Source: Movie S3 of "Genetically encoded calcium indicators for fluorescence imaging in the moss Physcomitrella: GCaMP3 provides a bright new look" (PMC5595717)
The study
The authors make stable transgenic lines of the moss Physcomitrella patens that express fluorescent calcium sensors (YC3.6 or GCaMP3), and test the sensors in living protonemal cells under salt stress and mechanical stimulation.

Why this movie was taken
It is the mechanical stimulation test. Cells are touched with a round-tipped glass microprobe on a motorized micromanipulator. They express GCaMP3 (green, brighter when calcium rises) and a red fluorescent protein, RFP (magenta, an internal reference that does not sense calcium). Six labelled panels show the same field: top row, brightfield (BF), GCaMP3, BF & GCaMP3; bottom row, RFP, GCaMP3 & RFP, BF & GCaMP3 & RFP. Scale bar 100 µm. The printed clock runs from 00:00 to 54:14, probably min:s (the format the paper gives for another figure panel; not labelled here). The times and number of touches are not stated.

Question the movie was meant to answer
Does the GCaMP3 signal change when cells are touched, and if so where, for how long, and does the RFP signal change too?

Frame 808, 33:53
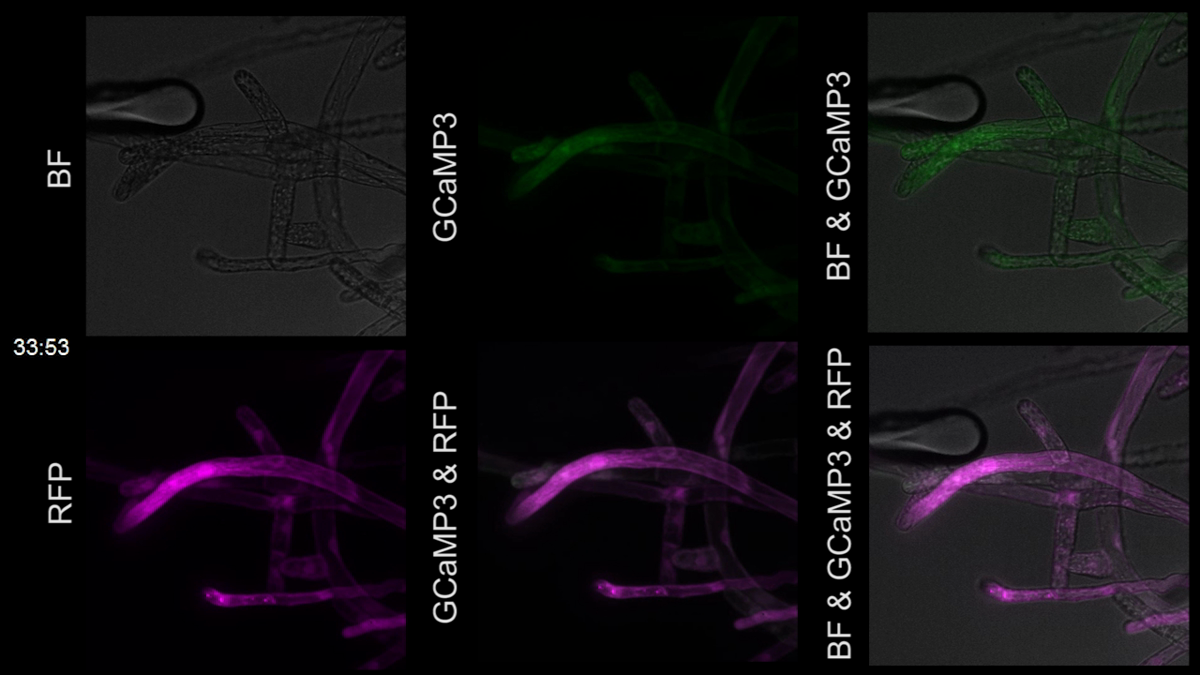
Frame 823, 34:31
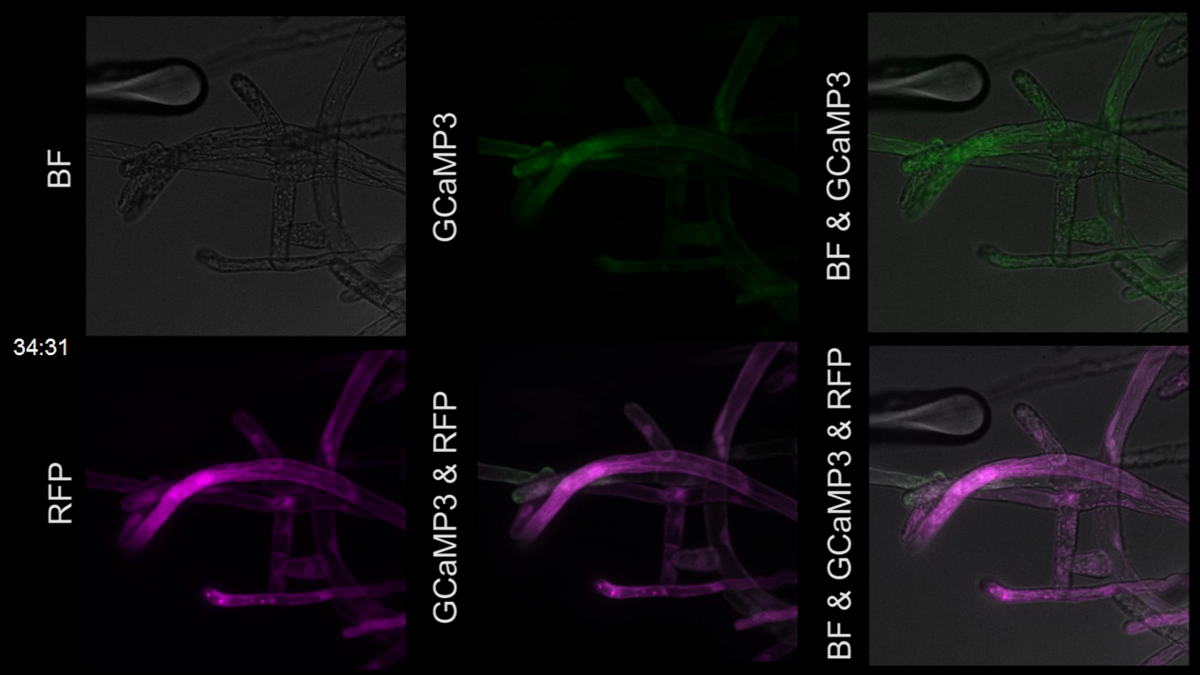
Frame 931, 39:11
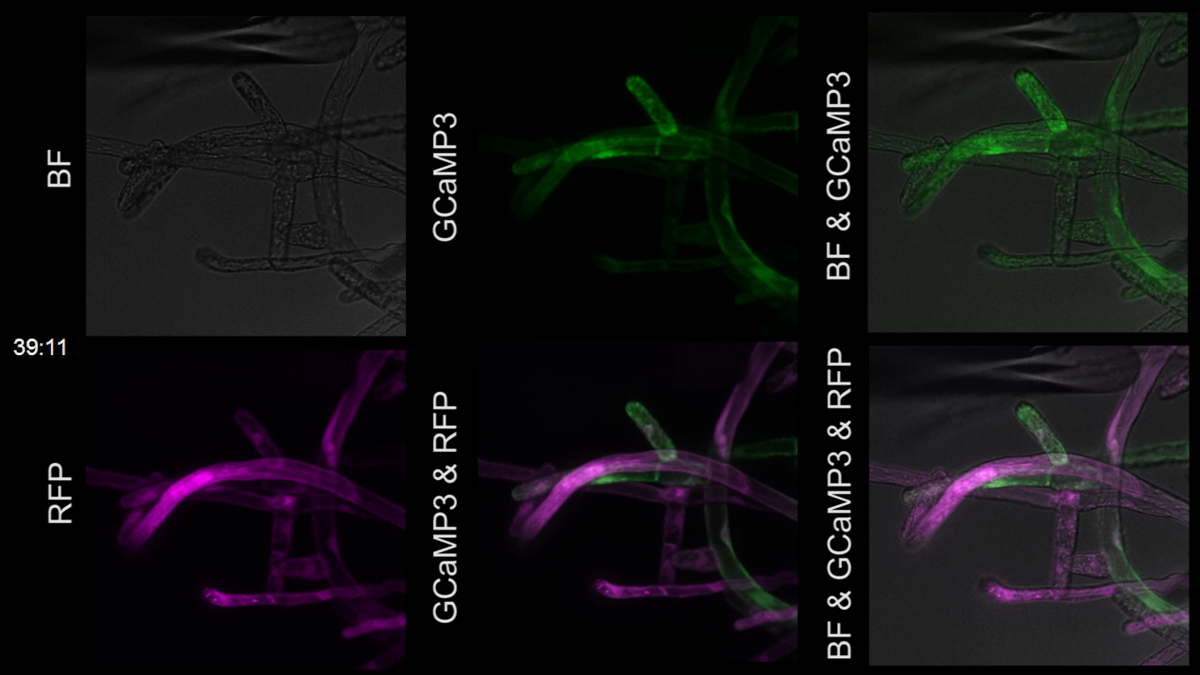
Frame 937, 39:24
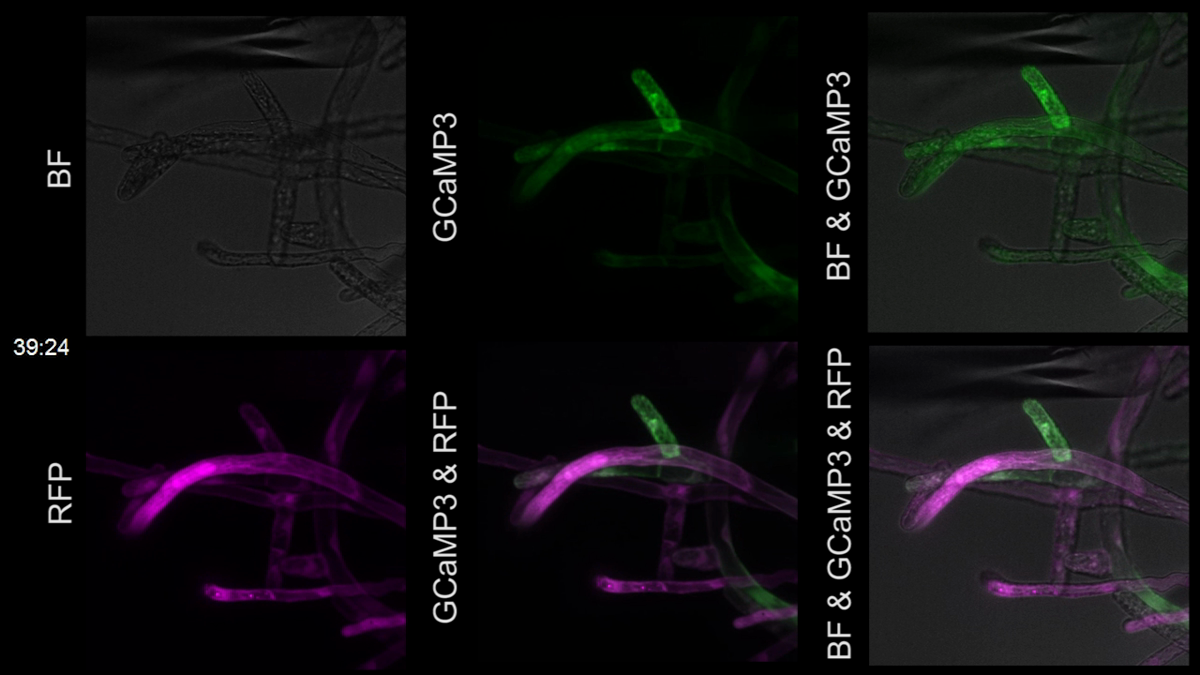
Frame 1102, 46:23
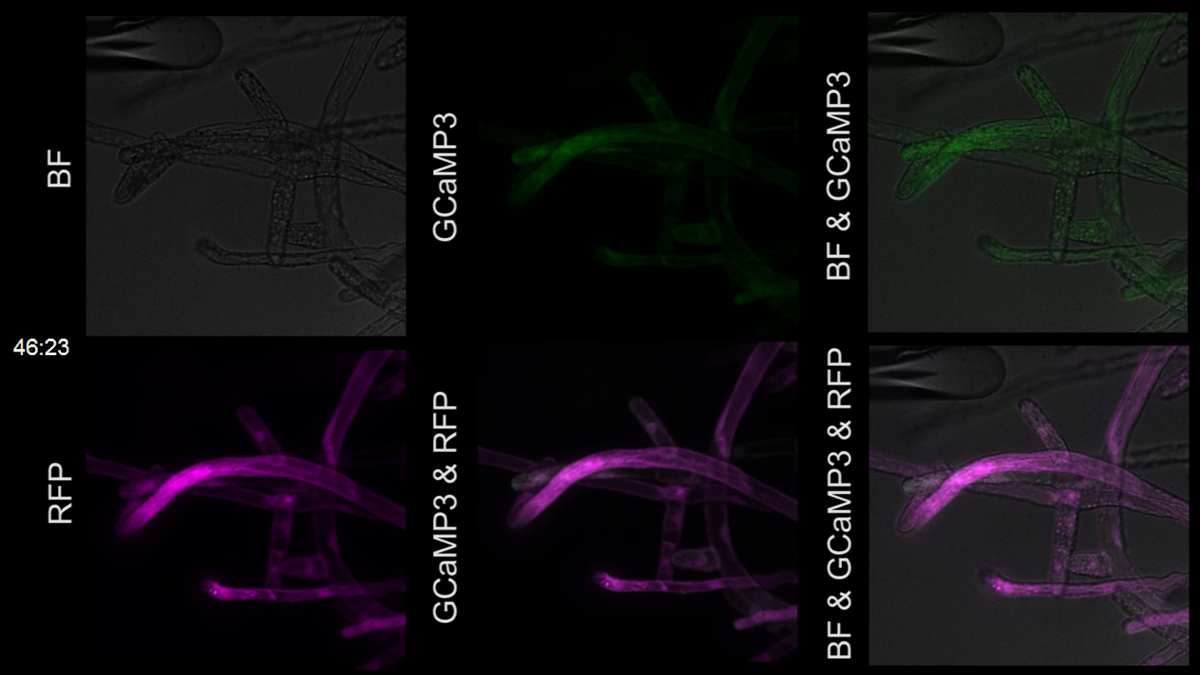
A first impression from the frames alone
One filament carries slow calcium waves in opposite directions about six minutes apart. Seen: GCaMP3 rises at the untouched base from 35:22, peaks there near 36:20 and in the far part about 45 s later. A second rise starts in the far part, pressed at 39:24, peaks there near 42:15 and reaches the base about 45 s later. RFP and position stay steady. Both fronts move at roughly 1 µm/s. Inference: this is a regenerative release-and-refill wave that can start at either end, with the pressed site possibly becoming the new origin after more than a minute. Known: spontaneous waves occur in moss filaments, but usually rarely.

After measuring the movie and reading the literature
Slow calcium spreads reverse direction in moss filament
In one moss filament, calcium first spread slowly from the base outwards and about six minutes later, roughly a minute after a glass probe had dented the outer part, from the dented stretch back to the base, at a pace simple diffusion can explain; whether the dent caused the reversal is untested.

No test here can show that the dent caused the reversal, and the test for an amplifying wave came out without support. What is seen is narrower: one filament, four calcium rises, of which three were base-first and one far-first. Two of the four crossed the visible length, one in each direction.

In the outward rise, GCaMP3 half-rises at the base at about 35:52 and in the far part some 40 s later. In the return rise, the far part half-rises at about 41:52 and the base about 28 s later. Fits give 1.3-2.1 µm/s with opposite sign. RFP stays near 1 (0.94-1.09), so movement or focus does not explain it.

The press is real. The probe dents the far part at 39:11-39:34 and 39:49-40:12. The return rise begins inside the second dented stretch, 65-85 s after the dent ends. Against a simple link, a weaker dip at 7:50 gave no rise, and both deep dents precede the same single rise. Across the field, dented tiles rose more often than shuffled ones (34% against 18-23%), but the tiles are not independent, and 191 of 308 tile rises had no local dent in the preceding 150 s. The delay also exceeds that in Fig. 1f, where the peak follows touch by about 0.6 min.

Two parts of the first reading weaken. The "untouched base" is not secure: the tangle is disturbed near 34:15, and a lower stretch rises just before the tall base. And "regenerative" is not needed: diffusion with decay fits 2 of 2 full-length rises, D near 30 µm2/s, R2 0.90 and 0.94. The return rise also fades nearly fivefold. A small recovery of the outward rise at its far end is the only hint of amplification. Nothing bears on store refilling.

Field activity is near zero in the first six minutes and low and flat after about 45 min, but high while the probe moves. Yet probe-free Movie S2 has a filament with slow one-way rises, twice in the same direction and coarsely sampled, so spontaneous waves remain a rival. Movie S1 was not analysed.

The paper reports local touch transients and plots another episode and region. PMC12944216 already reports start site and direction changing within a single moss cell, and PMC10434737 signals running both ways along protonema. This is a mechanical case of a known behaviour. What is left as new is a possible delayed origin at a dent, from one event. Pressing alternate ends repeatedly at 1 s sampling would decide it.

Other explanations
1. Return rise unrelated to the dent (spontaneous or general stress, shifting start site), about 35%. For: most tile rises lack a local dent, unprobed S2 has slow rises, and moss cells change initiation site and direction without a probe. Against: quiet before and after probing, origin inside the dent.
2. Regenerative release-and-refill wave, about 20% (a question of spread, so it overlaps with the others). For: near-constant speed, fairly even outward amplitude. Against: return rise falls nearly fivefold and diffusion fits. No data on stores.
3. Outward rise relayed from the neighbouring lower stretch, about 40% for that rise. For: lower stretch rises 35:01-35:16, tall base from about 35:30. Against: 85-115 µm is hidden by a crossing filament.
4. Outward rise also mechanical: brief whole-tangle disturbance near 34:15. So "untouched" is not secure.
5. Artefact (focus, drift, scan order), under 5%: RFP flat, lags of opposite sign.

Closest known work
Nearest: PMC12944216 (opened, selected passages). P. patens GCaMP6f at 1 frame/s: waves travel directionally within protonemal cells over about 1 min, and "the site of wave initiation and the direction of propagation were not static throughout stimulation, even within a single cell". Spontaneous waves were more common after short adaptation. Same: slow waves, changing origin and direction in one cell. Differs: chitin or spontaneous, no local press.
PMC10434737 (opened, selected passages): GCaMP3 protonema after H2O2, signals towards and away from the stimulus at 5.5 and 5.2 µm/s, some with decrement. Same: both directions, decrement. Differs: chemical stimulus, faster, not reversal in one cell.
PMC5595717 (source, read): local touch transients only.
Left as new: a far-first rise from a recently dented stretch, after a long delay, in a cell that had risen base-first; one event.

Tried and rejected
Automated event detection: in S3 crossing filaments merged and the two waves were not cleanly isolated, so its directions are not used; in S2 it only nominated events for inspection. The S2 scale in a check was a guess, later measured as 94 px per 100 µm, so its speeds are not quoted. Passive spread could not be rejected. The field-wide dent test leans towards dents but is not decisive. My first wording, that the cell fired along its length base-first three times, is narrowed: two of those stayed near the base. Literature searches found nothing closer.

